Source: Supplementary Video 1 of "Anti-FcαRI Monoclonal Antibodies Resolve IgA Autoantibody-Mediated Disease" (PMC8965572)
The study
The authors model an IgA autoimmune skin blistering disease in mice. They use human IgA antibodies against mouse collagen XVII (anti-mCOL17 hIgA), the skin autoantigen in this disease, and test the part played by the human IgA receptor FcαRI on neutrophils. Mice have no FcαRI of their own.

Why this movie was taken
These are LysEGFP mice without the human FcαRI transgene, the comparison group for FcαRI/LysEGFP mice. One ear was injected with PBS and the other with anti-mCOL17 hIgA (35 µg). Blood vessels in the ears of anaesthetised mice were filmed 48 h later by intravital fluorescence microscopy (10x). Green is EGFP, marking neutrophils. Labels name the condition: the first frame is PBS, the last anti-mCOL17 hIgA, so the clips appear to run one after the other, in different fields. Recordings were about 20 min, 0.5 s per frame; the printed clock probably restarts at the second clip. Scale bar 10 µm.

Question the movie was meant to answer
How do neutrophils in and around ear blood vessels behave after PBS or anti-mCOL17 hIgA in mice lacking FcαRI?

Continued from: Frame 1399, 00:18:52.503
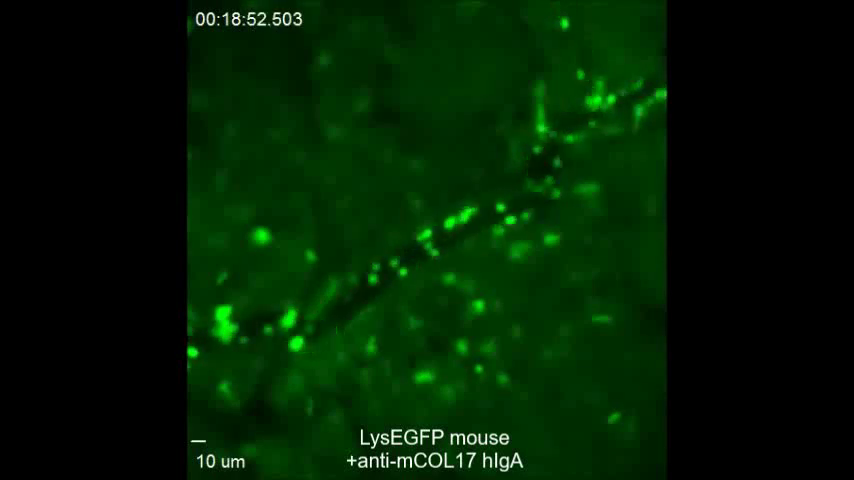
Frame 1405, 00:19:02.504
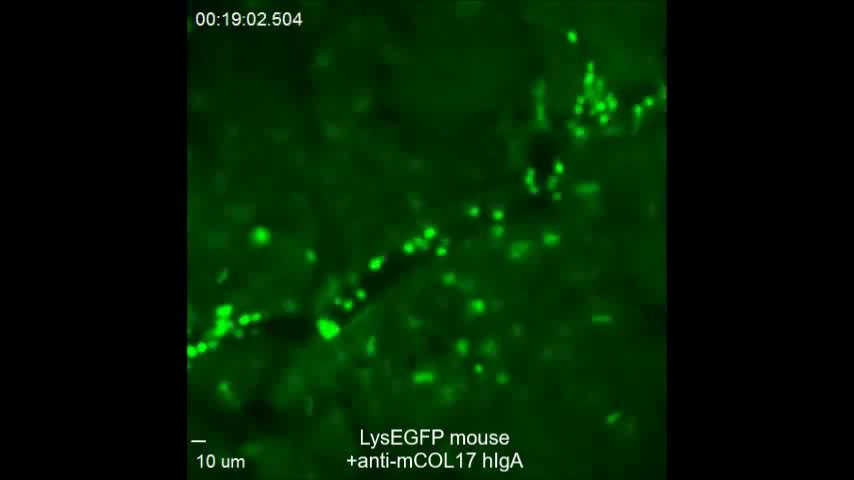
The neutrophils complete another stop-and-go cycle at the side-branch junction. The two groups left by the split roll on about 25 to 30 µm within 5 s, roughly 5 to 6 µm/s, and reach the downstream crowd. By 19:02 the next group has descended the straight stretch at about 4 to 5 µm/s and closed into a compact mass on the lower wall, just upstream of the junction. Selectin bonds probably re-form where shear falls; the rapid turnover argues against arrest.

The bright downstream upper-wall cell holds through these 10 s too, with others strung out around it, still consistent with integrin arrest.

Upstream, about ten neutrophils spread across the converging branches. One there advances only about 1 µm/s, suggesting slower flow in a small feeder. Another appears to leave a narrow branch and enter the bend at 3 to 4 µm/s.

Dermal cells hardly move, as expected of crawling over 10 s, and none visibly crosses the wall.

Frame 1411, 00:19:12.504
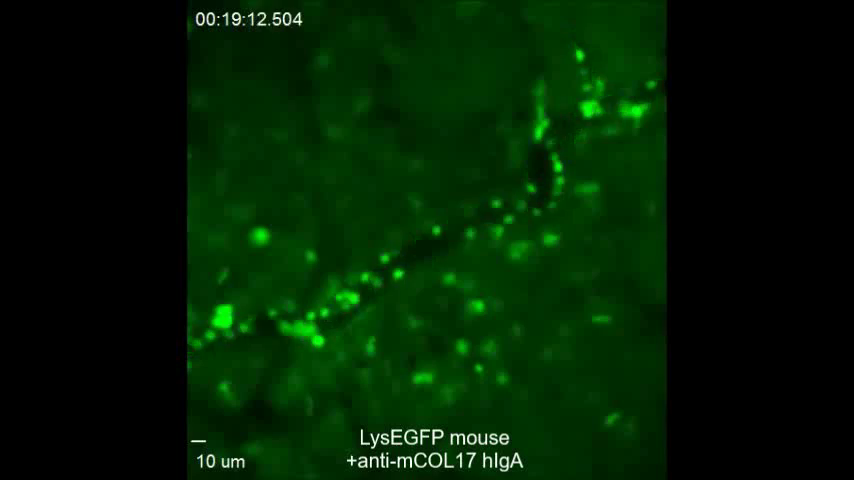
The neutrophils leave the junction unevenly, because each cell in a crowd rolls at its own pace. Between 19:02 and 19:07 most of the compact mass advances about 15 µm, near 3 µm/s, while one bright cell stays at its rear on the lower wall, shifting only about 6 µm by 19:12. That cell probably has more selectin bonds or less flow on it. The front group then stretches to over 20 µm along the wall and slows as later cells close in, forming another clump opposite.

Upstream, cells that were spread through the converging branches have packed into two groups, creeping in the side feeder at about 1 µm/s. Others enter the bend at roughly 5 µm/s and line its outer wall in single file, so crowding and release also occur upstream, probably helping generate the pulses.

The downstream upper-wall site stays occupied, but neighbours now merge with it, so continued arrest is only presumed. Dermal cells scarcely change, and none visibly crosses the wall.

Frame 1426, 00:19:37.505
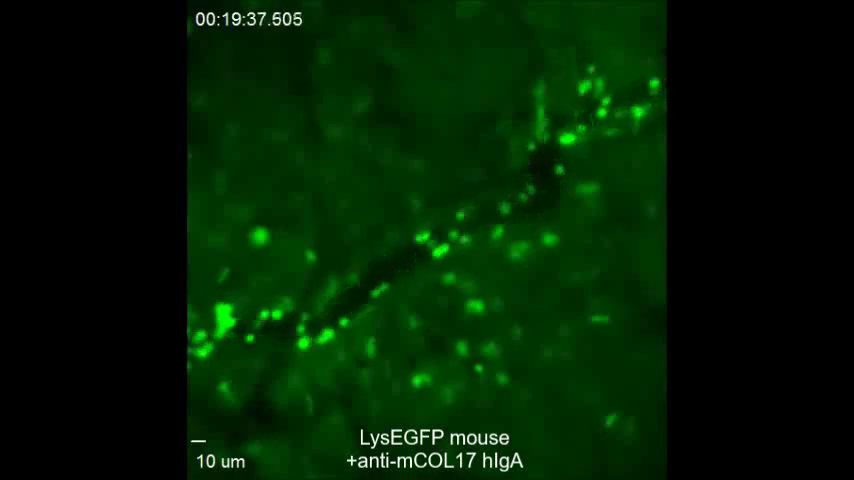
The venule clears one crowd at the side-branch junction and passes it downstream, where a more persistent group of neutrophils works as a bottleneck. The junction clump loosens by 19:17, its leading cells rolling about 17 µm at 3 to 4 µm/s, and by 19:22 they have packed against the downstream upper-wall cells in a mass about 30 µm long. Cells then gather farther downstream while the mass shrinks, leaving a core at the same wall site. A core that keeps its place while neighbours come and go again favours β2-integrin arrest, now probably of two or more cells, although exchange within it cannot be excluded.

The junction's lower wall is soon repopulated by cells coming down the straight stretch. Upstream, the two packed groups disperse by 19:17; a compact group forms again and enters the bend by 19:37 at roughly 3 to 4 µm/s, so the next pulse is already under way.

Dermal cells barely move, and none visibly crosses the wall.

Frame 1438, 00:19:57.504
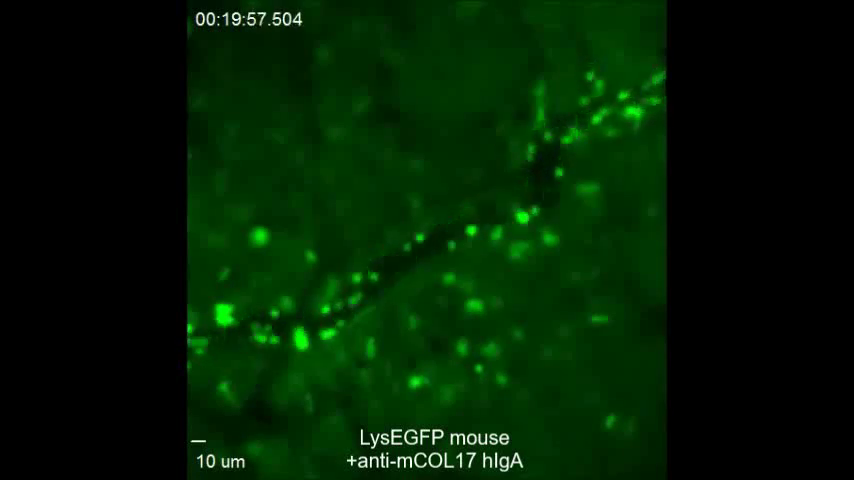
The neutrophils end the recording still rolling in stop-and-go waves. The compact group entering the bend covers about 22 µm by 19:42, creeps at roughly 1 µm/s along the outer wall until 19:47, then speeds up again to about 5 µm/s by 19:57. A separate cell reaches the same stretch and also creeps, so the brake is probably local, from lower shear or denser selectins, rather than a property of one group. At the junction, cells stretch along the lower wall, pack together by 19:52 and shed leading cells by 19:57. The downstream upper-wall group shrinks at 19:47 and is compact again by 19:52 in the same place; arrest of some cells remains likely, with partial exchange.

Dermal cells barely move, and none visibly crosses the wall. Without FcαRI, neutrophils in this IgA-injected ear mainly roll, at speeds like those after PBS, but the straight stretch now carries two to three times as many bright cells as in the first minutes. This growing traffic could reflect spreading inflammation, warming or handling of the ear, or changing flow; one field cannot tell these apart.

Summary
Neutrophils in these ears both stick to and roll along venule walls: endothelial selectins probably catch and release them while blood flow pushes them on, and β2 integrins probably hold some. After PBS, about half of the bright cells hold their place for at least 30 s in the first two minutes, and some for minutes (one from about 3:55 to 8:05), while others roll past. Bright cells then dwindle, but half of the vessel also leaves the focal plane between about 4:00 and 6:15; only in the stretch that stays in view, falling from about seven cells to one to three, can a real decline be argued. One tracked cell rolls about 240 µm at a mean near 4 µm/s (18:21–19:26). No neutrophils accumulate in the dermis.

In the IgA-injected ear, filmed separately, EGFP-bright cells already lie in the dermis at the start, and distinct ones rise from about eleven to nearly twenty by 9:00. Several crawl at 2–4 µm/min, consistent with extravasated neutrophils, while less mobile ones may be resident myeloid cells. Neutrophils roll from the bend downstream in waves at about 3–6 µm/s, and traffic in the straight stretch grows two- to threefold over the recording. Others enter through a narrow feeder (1:31–5:01). Crowds at the side-branch junction and downstream end disperse within seconds to minutes, but one cell holds at the bend from 10:25 to about 12:20 and a downstream wall site stays occupied from about 15:42 to 19:57, suggesting arrest. No cell is seen crossing the wall.

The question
The movie answers the question partly. Neutrophils lacking FcαRI roll slowly in both ears, at similar speeds; PBS frames from 18:21 to 19:26 and IgA frames from 11:57 to 14:17 and 18:27 to 19:57 show this best. They can also arrest in both. Adhesion of 30 s or more is actually commonest in the first minutes after PBS (0:00–3:00), so this movie gives no sign that IgA makes neutrophils without FcαRI adhere more firmly. Outside vessels, the ears differ: PBS frames show no dermal accumulation, whereas IgA frames show dermal cells from the start, some crawling. Each condition has one field, and focus drifts during PBS, so IgA, injection injury and vessel choice cannot be separated. In the companion recording of FcαRI/LysEGFP mice, the vessel after IgA is packed with EGFP-bright cells throughout, far denser than here, which suggests that FcαRI adds strongly to the response. Its PBS ear also contains a few EGFP-bright cells outside the vessel, so such cells alone do not prove an IgA effect.

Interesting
First, neutrophils travel in pulses after IgA, with groups packing in converging branches before entering the bend (13:12–14:17, 19:12–19:57). Uneven feeder flow or crowding could generate them. I am confident of the pulses, not the cause. Labelling plasma or red cells to measure flow in each branch while tracking neutrophils would test this.

Second, one downstream wall site, where a narrow feeder opens into the venule, keeps a bright core while neighbours come and go (15:42–19:57). It could be an integrin-arrested cell or group acting as a bottleneck, or a sticky or low-shear patch with changing occupants. I am moderately confident of arrest. Photoconverting the core would show whether cells exchange; blocking β2 integrins, E-selectin or P-selectin would identify the adhesion.

Third, EGFP-bright dermal cells occur without FcαRI. IgA might recruit neutrophils through complement, or injury might; some may be monocytes or macrophages. Their presence is clear, their identity and cause uncertain. Ly6G labelling, nonspecific IgA controls, and complement depletion or C5aR1 blockade across many fields would separate these.

